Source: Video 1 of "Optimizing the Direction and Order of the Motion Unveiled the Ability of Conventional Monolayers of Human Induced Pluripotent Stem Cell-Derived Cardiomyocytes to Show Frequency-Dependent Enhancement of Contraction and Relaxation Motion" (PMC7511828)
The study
The authors grow dense single-layer sheets of human iPSC-derived cardiomyocytes (iCell Cardiomyocytes 2) on a fibronectin-coated 64-microelectrode array. They record field potentials and cell motion together, and test how pacing site, pacing rate, oxygen supply and isoproterenol affect the motion.

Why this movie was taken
It is listed as the spontaneous cardiac cycle, without pacing; a companion movie is listed as its heat map version. Phase contrast at 37°C, one panel, no fluorescent marker or colour code: motion is read from displacement of the image texture. The 8 × 8 grid of dark squares fits the 64 electrodes. The related figure was recorded under 95% O2 + 5% CO2. The observed area was 1,365 × 1,365 µm. Images were acquired at 150 frames per second, but the playback speed is not stated, no clock is printed, and many frames in the file are repeats.

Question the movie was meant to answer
How does the sheet move during an unpaced beat, and where and when do different regions move?

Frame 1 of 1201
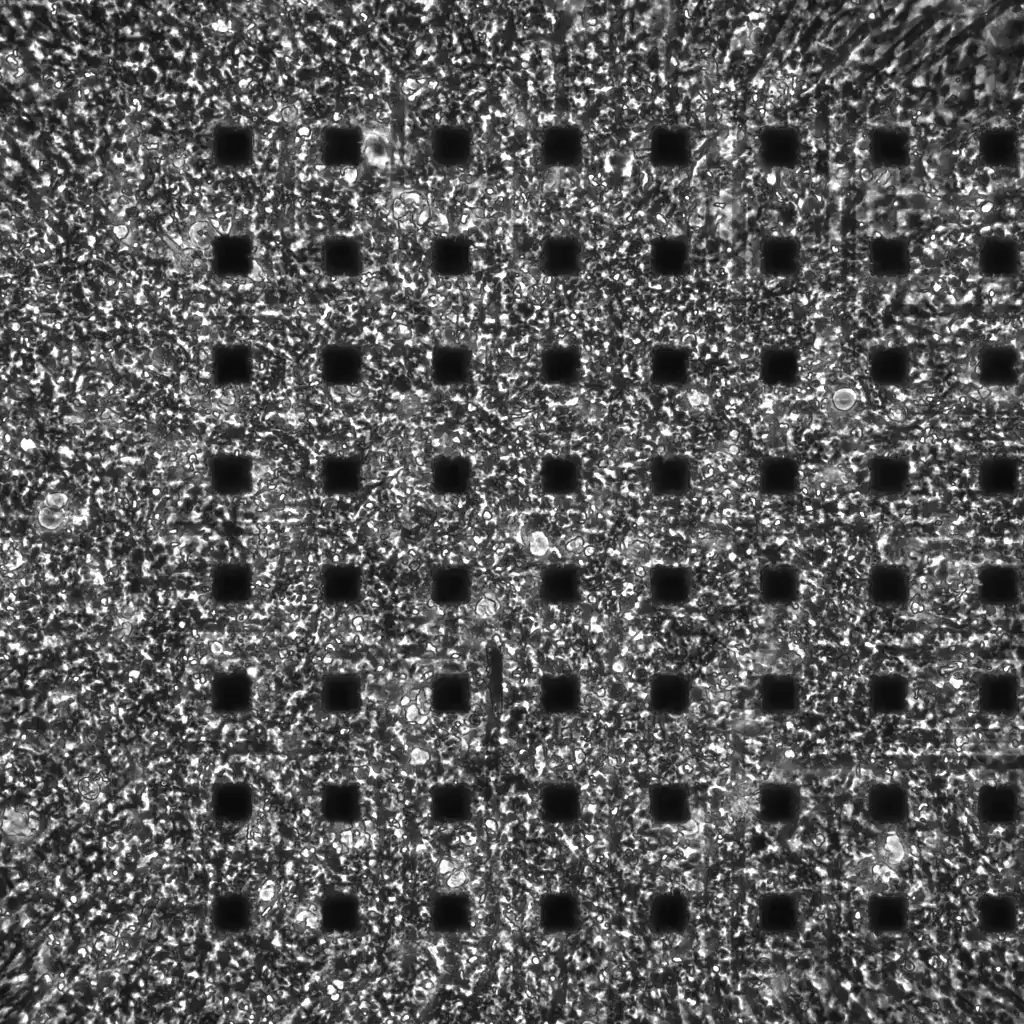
The system is a confluent sheet of human iPSC-derived cardiomyocytes, attached through fibronectin to a rigid electrode array and working as one electrical and mechanical unit. Such cells are known to depolarise spontaneously, because pacemaker currents and calcium cycling act against a weak resting potassium current. Gap junctions pass the action potential from cell to cell, calcium enters and triggers further release from the sarcoplasmic reticulum, and myosin then shortens the sarcomeres until calcium is pumped away.

With no pacing here, the sheet must set its own rhythm, and the origin of the beat may lie outside the field. At conduction speeds typical of these cultures (roughly 10–20 cm/s), excitation would cross this 1.4 mm field in about 7–14 ms, only one or two acquired frames, whereas contraction and relaxation last hundreds of milliseconds. Because neighbours pull on each other and on the substrate, local displacement should reflect force imbalance, not simply local shortening.

The granular cell texture fills the spaces between electrodes without an obvious large gap, so a continuous mechanical path is plausible; scattered bright, rounded bodies are probably dead or loosely attached cells. The fixed electrodes provide a reference for movement. One frame cannot show whether the sheet is resting or contracting.

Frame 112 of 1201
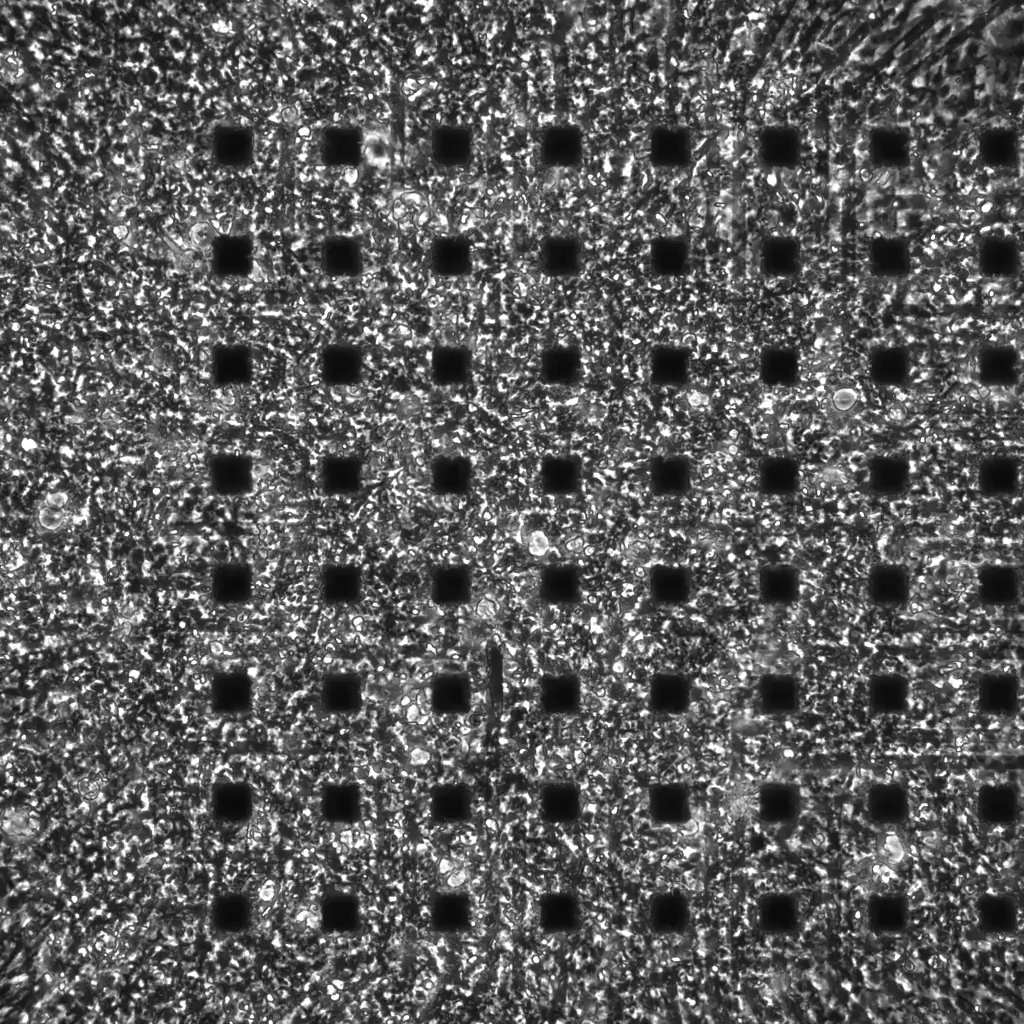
The sheet rests for most of this interval and then begins to contract, with the first movement appearing just after frame 103. Until then the cells keep their positions within the measurement limit. By frame 112 a typical patch of cells has been carried about 0.5 µm, and the fastest patches nearly 2 µm, while the electrodes stay fixed. Cells around the upper electrode rows and in the lower right of the array already head toward the middle rows.

The rest fits diastole, when cytosolic calcium is known to be low and few cross-bridges form, while pacemaker current and sodium–calcium exchange probably bring the membrane to threshold. The sudden start then fits calcium release recruiting cross-bridges.

Left, middle and right thirds of the sheet start within the same few file frames, with no sweep from one side. That is expected if the action potential crosses the field in a few milliseconds, so the first movement does not locate the pacemaker. Repeated file frames prevent turning the pause into a beat rate.

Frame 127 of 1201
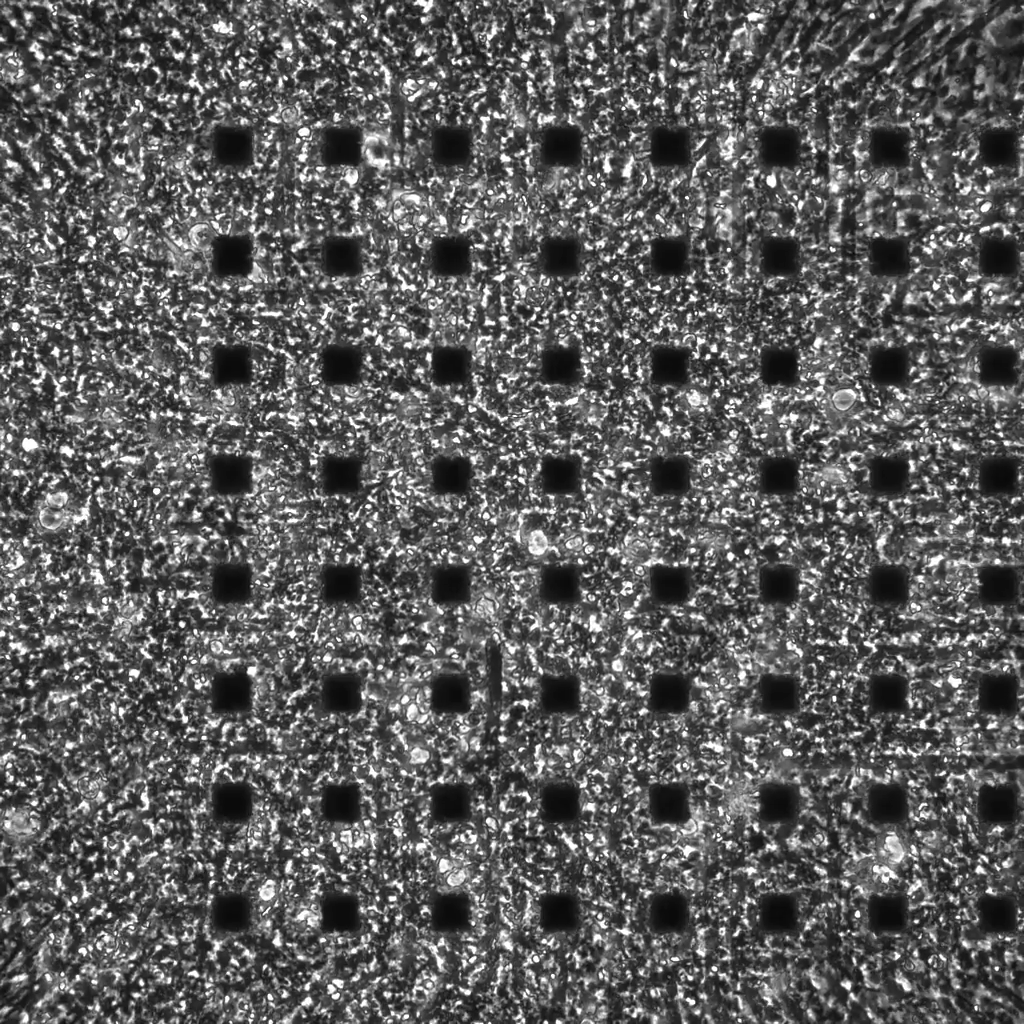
The sheet contracts strongly and is close to its peak by the end of the interval. Cells from the upper rows move down and cells from the lower and right parts move up and inward, so the tissue converges on the middle electrode rows. A typical patch is now about 1.3 µm from rest and the furthest about 4 µm, in the lower right of the array. The rounded body near the array centre has gone about 2 µm, away from the electrode below and to its right. The electrodes remain fixed, so this is not drift.

Calcium-activated cross-bridges are the likely motor. Cells shorten against fibronectin and neighbours, and the observed area shrinks by only about 0.3%, so most force is probably held as tension rather than turned into shortening. The middle rows, where the tissue is compressed, are probably winning the pull.

The lower-central cells join late: they cover 40% of their stroke about eight file frames after most other cells. Since all regions begin moving together, this lag more likely reflects balanced or opposing pulls at first than late excitation.

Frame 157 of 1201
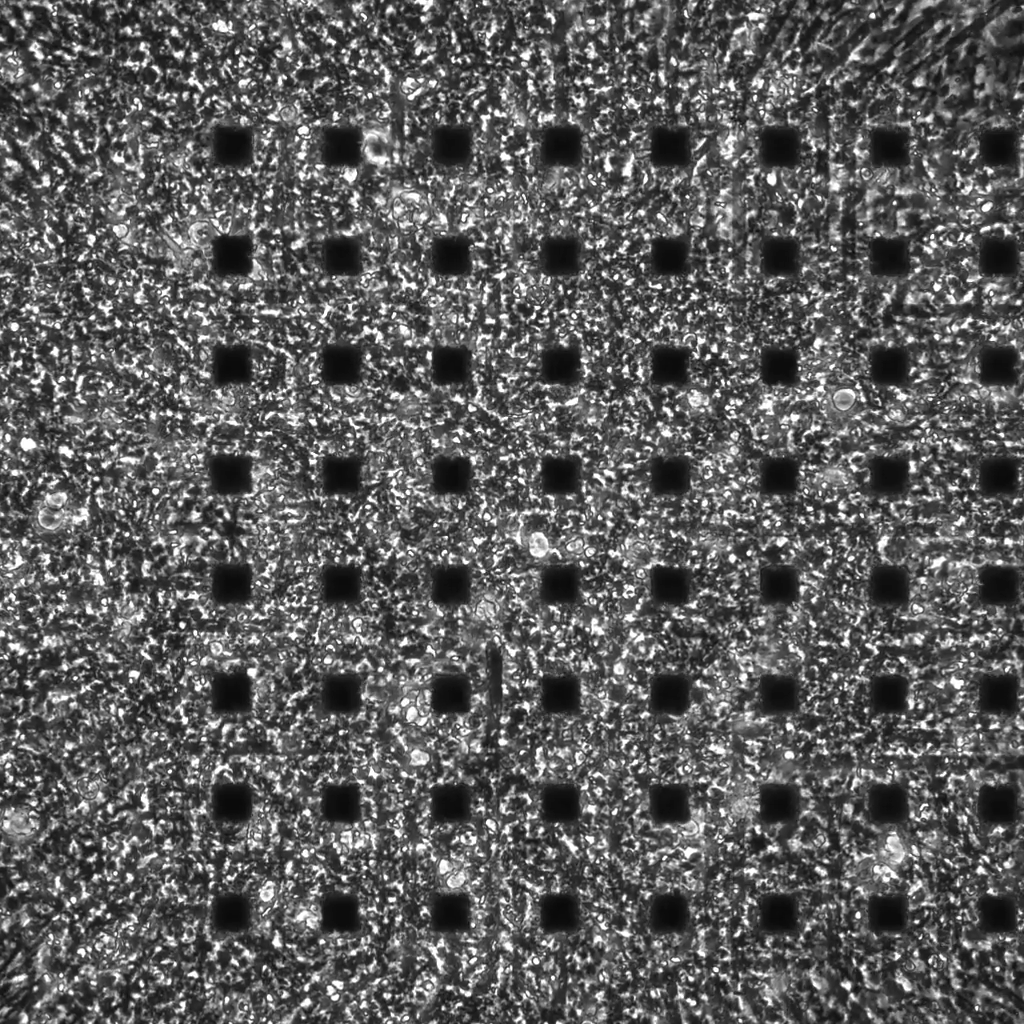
The sheet passes its contraction peak near frame 133 and relaxes, and by the end of the interval it has gone past its resting position in the opposite direction. The rounded body near the array centre, about 2 µm from rest at the peak, returns and ends about 1.5 µm beyond rest, toward the electrode below it. Lower-central and upper-left cells have likewise begun to move apart from the middle rows they had converged on.

Falling calcium, pumped by SERCA and carried out by sodium–calcium exchange, probably lets cross-bridges detach, so strained cytoskeleton and adhesions push the cells back. Pure elastic recoil should stop at rest. Moving past it suggests that some cells let go while neighbours, perhaps outside the field, still pull and stretch them; elastic rebound is another possibility.

The lower-central cells, which joined the contraction late, are among the first to return. Cells come back along a different path from the one they took out, so regional tension must rise and fall in different orders.

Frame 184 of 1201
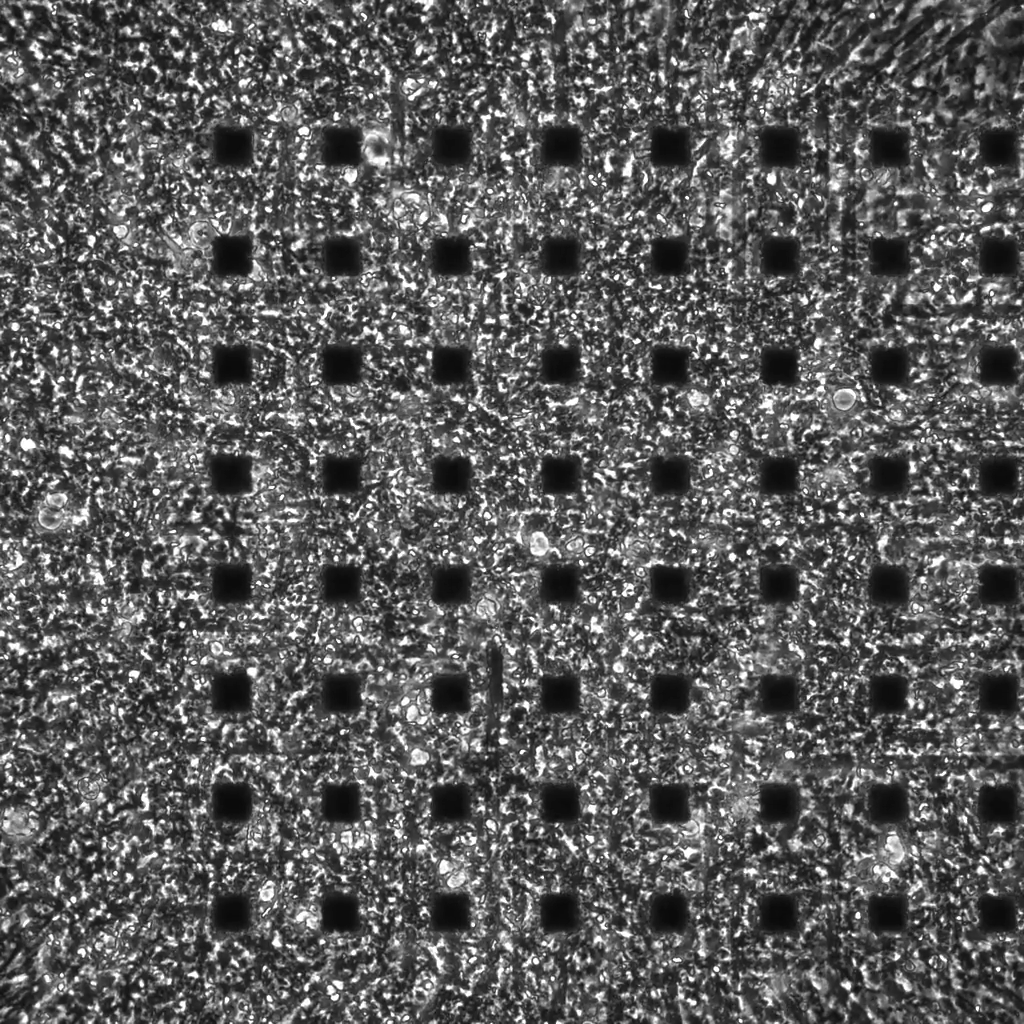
The sheet reaches its greatest movement beyond rest near frame 169 and then settles back toward its resting position. At that point the cells have spread away from the middle electrode rows instead of converging on them, by about 1.2 µm in a typical patch and over 3 µm in the lower right. By frame 184 only about 0.3 µm remains.

The middle of the sheet is therefore briefly longer than at rest, with the observed area about 0.2% larger. A likely cause is uneven relaxation: cells that have released their cross-bridges are stretched by neighbours that still bear force, and the stretch disappears when those neighbours relax too. Rebound of elastic cytoskeleton and adhesions could contribute, but a cell layer this thin in fluid should be heavily damped, so free oscillation is less likely.

Even the paired bodies left of the array move, by about 1 µm at the extreme, so the event involves the whole sheet. The beat thus has three strokes: inward shortening, outward relaxation past rest, and return.

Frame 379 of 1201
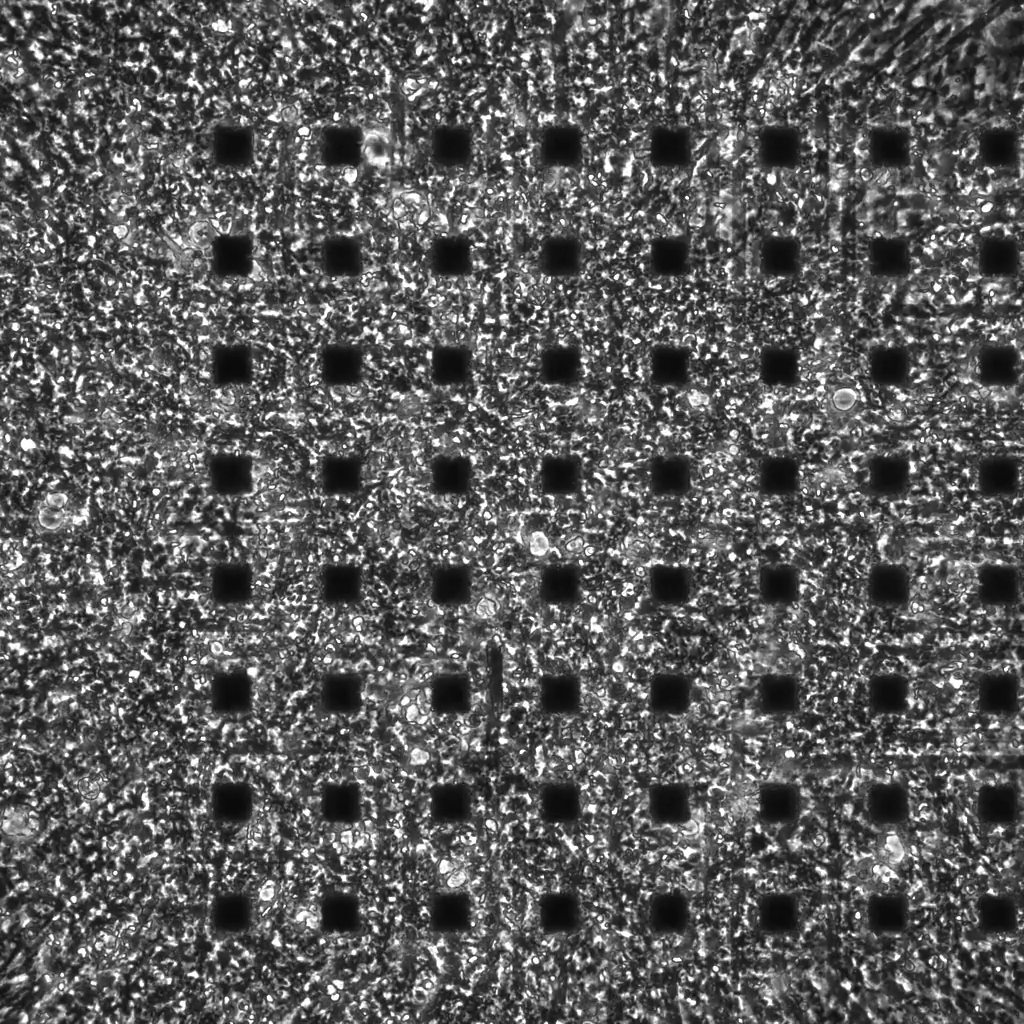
The sheet finishes its relaxation and then rests until the very end of the interval. The last 0.3 µm or so of displacement fades over the early part as a slow creep, and by about frame 376 the cells sit within 0.1 µm of where they were before the beat. The rounded body near the array centre has also come home. At frame 379 a new movement may just be starting, but it is still too small to describe.

The quick return followed by a slow tail fits two processes: most cross-bridges detach as calcium falls, then viscoelastic cytoskeleton and adhesions, with perhaps a few remaining cross-bridges, let go slowly. Such late creep is too small to be a second contraction.

The exact return shows that the beat left no lasting slip of adhesions or junctions. In such cells, diastole is when pacemaker current and sodium–calcium exchange bring the membrane back toward threshold, which moves nothing.

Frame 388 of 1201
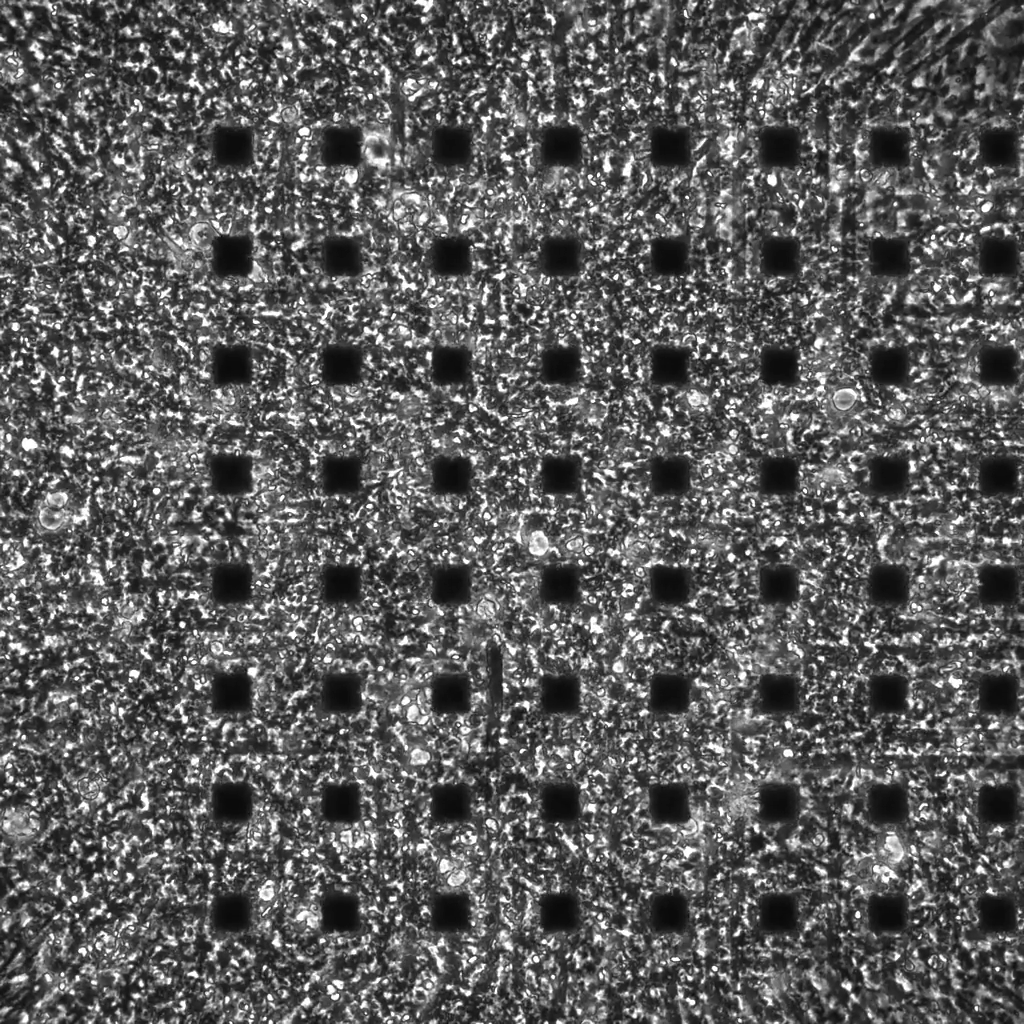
The sheet is contracting again. Within this short interval a typical patch of cells is carried about 0.7 µm and the fastest, in the lower right of the array, about 2.5 µm, so roughly 40% of the stroke is done by frame 388. Upper cells and lower-right cells again head toward the middle electrode rows, as in the beat before. Cells across the left, middle and right of the array move together, and the electrodes stay fixed.

The likely cause is calcium release recruiting cross-bridges throughout the sheet almost at once, because conduction through gap junctions is fast compared with the build-up of force. The lower-central cells have hardly moved yet, again lagging behind those around them. They may be shortening already while pulls on them cancel.

The onset comes about 274 file frames after the previous one, which suggests a spontaneous rhythm, although two onsets cannot show that it is regular.

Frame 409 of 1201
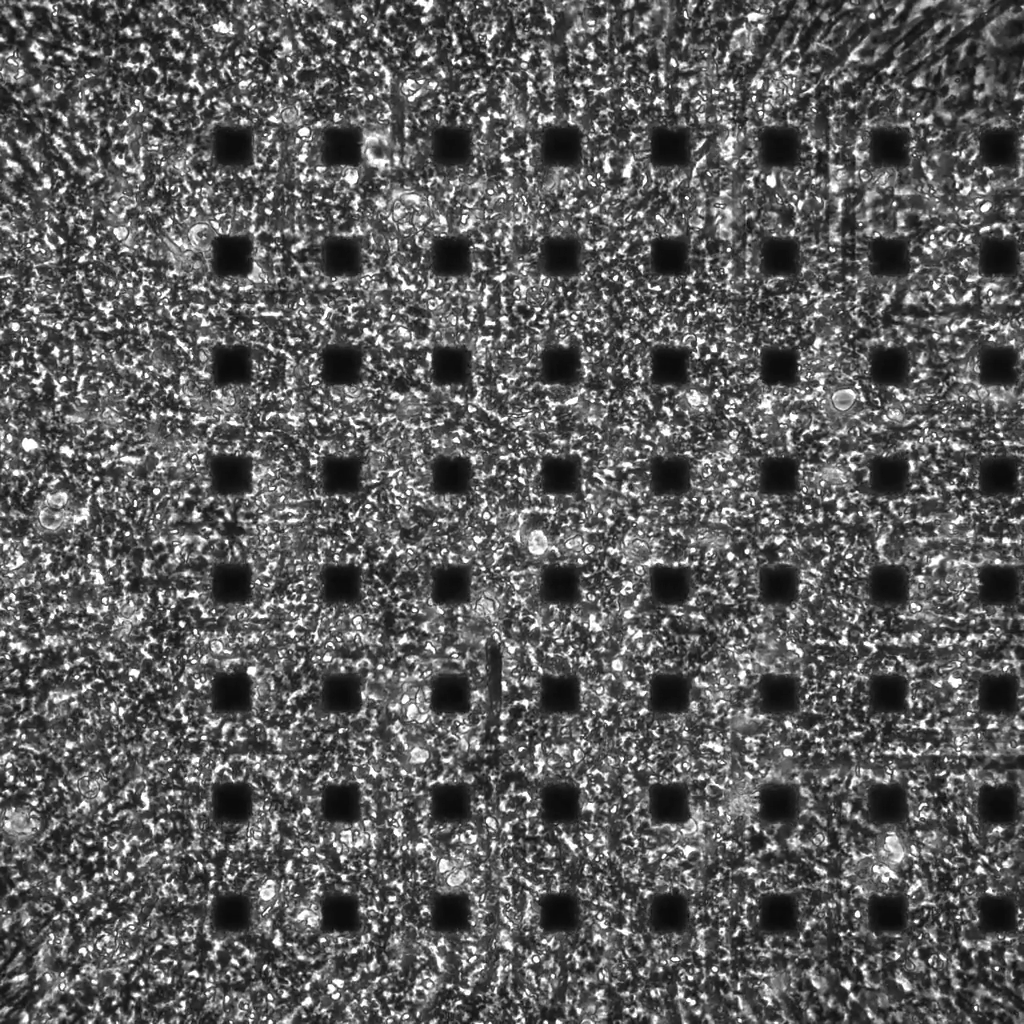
The sheet completes its shortening stroke, reaching peak contraction at about frames 406–409. The tissue converges on the middle electrode rows: the rounded body near the array centre ends about 2 µm from rest, away from the electrode below and to its right, and the one beside the third electrode column moves upward by about 1.6 µm. Lower-right patches have gone up to about 4 µm, while the electrodes stay fixed.

The movement slows toward the end, as expected when rising cross-bridge force meets growing elastic resistance from neighbours, cytoskeleton and fibronectin attachments. Calcium is probably already falling while force is near its maximum.

The peak pattern is almost identical to that of the first beat, patch by patch. The direction each cell takes is therefore set by something that persists between beats, such as anchorage, stiffness or cell strength, together with a similar activation route. The lower-central cells have caught up and now move more than most of the sheet.

